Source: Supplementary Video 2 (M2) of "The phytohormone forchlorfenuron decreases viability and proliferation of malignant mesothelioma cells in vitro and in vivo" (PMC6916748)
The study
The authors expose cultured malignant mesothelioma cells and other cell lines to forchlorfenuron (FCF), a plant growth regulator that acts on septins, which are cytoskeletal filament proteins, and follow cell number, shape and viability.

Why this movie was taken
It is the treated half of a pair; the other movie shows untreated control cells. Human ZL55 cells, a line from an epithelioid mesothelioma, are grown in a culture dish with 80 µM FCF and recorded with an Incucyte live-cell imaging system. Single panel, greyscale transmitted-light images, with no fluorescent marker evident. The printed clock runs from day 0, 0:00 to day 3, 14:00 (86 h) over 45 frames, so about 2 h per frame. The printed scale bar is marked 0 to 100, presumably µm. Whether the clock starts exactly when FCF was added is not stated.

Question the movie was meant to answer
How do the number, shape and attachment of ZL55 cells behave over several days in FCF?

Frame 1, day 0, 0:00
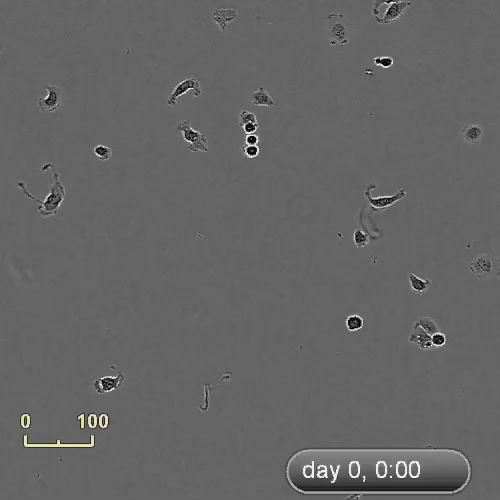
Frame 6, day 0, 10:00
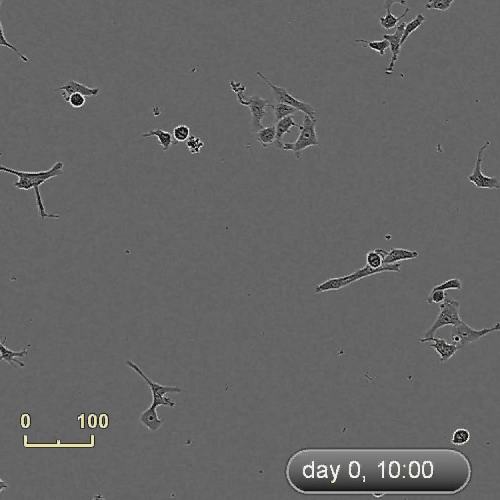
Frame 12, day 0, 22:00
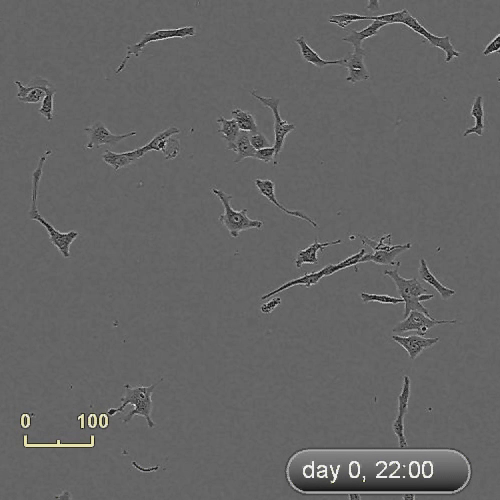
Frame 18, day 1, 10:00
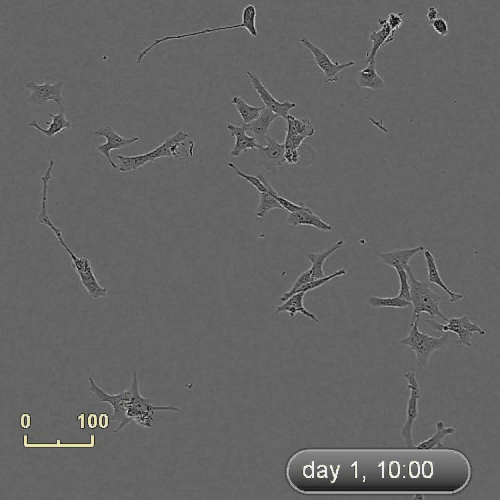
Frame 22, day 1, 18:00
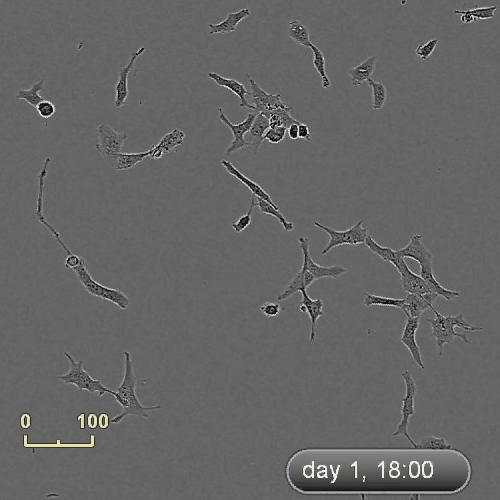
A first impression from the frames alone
One mitotic cell stays rounded for at least 4 h, with a plate-like bar in two successive frames, before dividing. Frames: a smooth bright-rimmed sphere is present at day 0, 8:00, 10:00 and 12:00. It has a bar-like interior at 10:00 and more clearly at 12:00, two smaller round cells at 14:00, and spread cells at 16:00. The notes used only the 12:00 bar. Established: rounded mitosis in cultured human cells usually lasts about an hour, so three consecutive round frames suggest a long prometaphase or metaphase. Inference: a checkpoint-type delay that is eventually resolved would let divisions continue while slowing growth, and would fit the reported G2/M effect. Other cells differ: the star-shaped cell is a sphere only at day 1, 2:00. A cell not yet well attached, or a different round cell at 8:00, is an alternative.

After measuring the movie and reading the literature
One treated cancer cell divided unusually slowly
Among eight cells that could be followed through rounding in a dish of mesothelioma cells given a septin-binding plant hormone, one seems to have stayed round for about four to eight hours before splitting, but nothing shows that the hormone caused it, and untreated cancer cells of other kinds can be this slow too.

What cannot be shown comes first. These files have no DNA label, one image per 2 h and no checkpoint inhibitor, so one identity, metaphase and mechanism stay inferred. The comparison with untreated cells could be made and gave no support for a drug effect.

A dividing ZL55 cell rounds up, lines up its chromosomes, splits and respreads. Here a bright-rimmed sphere appears between 6:00 and 8:00, persists at 10:00 and 12:00, and gives two small round cells at 14:00 and spread cells at 16:00. A matching bright-dark-bright band crosses it at 10:00 and 12:00, but is not clear at 8:00. After stage-shift correction it does not move between 10:00 and 12:00, though it moves about 13 um before that. The clump holds four cells, by my count, until the split. I infer one cell, round for 4-8 h by the clock. The control legend's 62 h conflicts with the printed 86 h.

The main rival is neighbours rounding in turn. That happens at frames 21-22 and probably at another site in frames 4-7. The constant count argues against it here without excluding it.

The wider claim fails on numbers. One of 8 traceable treated cells was long, against 0 of 7 control cells (p = 1). Two treated sites and one control cell are ambiguous; counting them all as long gives 3 of 10 against 1 of 8 (p = 0.59). With so few cells a moderate effect is not excluded either. Untreated sarcoma lines also show mitoses of up to 432 and 368 min, so a sporadic slow mitosis is the best reading.

The paper reports a ZL55 G2/M rise from 27.8% to 36.9%, which it ascribes to cytokinesis, and a fall in Ki67. Its growth, knockdown and viability figures hold no mitotic timing, and I found none in the text read. Septin 7 loss in fibroblasts stalls cytokinesis, a later stage than seen here. An earlier HeLa study cited for FCF mitotic defects was not opened, so novelty is not shown.

Verdict: a single-cell observation that stands as described. That FCF, or a checkpoint, caused it is untested. Imaging every 5 min with a DNA label, with and without FCF and a checkpoint inhibitor, would decide.

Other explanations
1. Two different neighbours rounding in turn (about 20%). For: it happens at frames 21-22 of this movie, upper then lower cell, four cells in frame 23; probably also at the site near (177,142), frames 4-7, where a sphere, two small round cells, a barred sphere beside a blebbing cell, and small cells follow. The focal frame-5 sphere lacks a clear bar. Against: no extra cell from frame 5 to 6, so the first sphere would have had to respread undivided.
2. Unspread or floating interphase cell until shortly before 12:00 (about 5%). For: control cells can stay compact for many frames. Against: those are rough-edged; none is at this place in frame 4; a bar is present at 10:00.
3. Repeated or spliced frames: rejected; frame differences 4.7-5.2 here, 0.19 at the one true repeat, frames 44-45.
4. Population-wide FCF mitotic delay: not supported. Typical rounding of 3-4 h would put about half or more of cells in two frames at a 2 h step; 7 of 8 are in one. 1 of 8 against 0 of 7: p = 1. Counting every ambiguous site as long, 3 of 10 against 1 of 8: p = 0.59; leaving out the control's ambiguous cell, 3 of 10 against 0 of 7: p = 0.23. With 1 of 8 the 95% range is 0.3-53%, so a moderate effect is not excluded either.

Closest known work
Nearest opened, PMC5369993 (passages): untreated sarcoma lines with mitoses up to 432 and 368 min. Same: occasional hours-long mitosis in cancer cells. Differs: other tumour, no FCF. What is left as new: only one example in FCF-treated ZL55.
PMC6916748 (source, opened): same cells and drug, G2/M rise ascribed to cytokinesis; cites a HeLa/MDCK study (its ref. 19) for FCF 'mitotic defects', which my searches did not return and I did not open. Differs: no single-cell timing.
PMC4133155 (opened, passages): SEPT7-null fibroblasts, about 70% divide in 70-130 min, about 30% stall in cytokinesis. Differs: that delay is after anaphase.
PMC4444126 (opened, passages): electric fields and septins in HeLa; normal progress to metaphase, blebbing at its exit. Differs: no held plate.
PMC8999537 (opened, passages): FCF and ZL55; repeats the G2/M statement, no mitotic timing in those passages.
PMC3747094 (opened, passages): cites FCF mitotic defects only. PMC4008567 (opened, no match).
PMC9890537 (search abstract only): Septin 9 loss arrests mouse oocytes at metaphase I.

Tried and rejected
Corrected from my first report: I had counted nine other treated cells as single-frame. Drift-corrected strips show round objects at the (177,142) site through frames 4-7, so its two spheres are now ambiguous; the sphere at frame 25, followed by one nearby at frame 26, is also ambiguous, as is a control cell at frames 11-12. One counted treated cell (461,436, frame 6) is partly hidden by the clock, so its division is not fully seen.
Global phase correlation returned zero drift because the fixed pattern dominates; a windowed correlation was then checked against the speck, agreeing to about 3 px. A dark-disc template missed barred spheres, the focal one included in frames 6-7, and was dropped; a first ring-detector run gave no output; the second found all three focal frames. Automatic chaining gave 22 treated and 18 control frame-to-frame pairs, mostly debris, beads, unspread cells or daughters, so it is not a mitosis count. A late three-frame sphere (frames 37-39) reads as a dying cell. Control vacuolated spheres were excluded. The census was by one unblinded reader, and dense control frames make it incomplete.

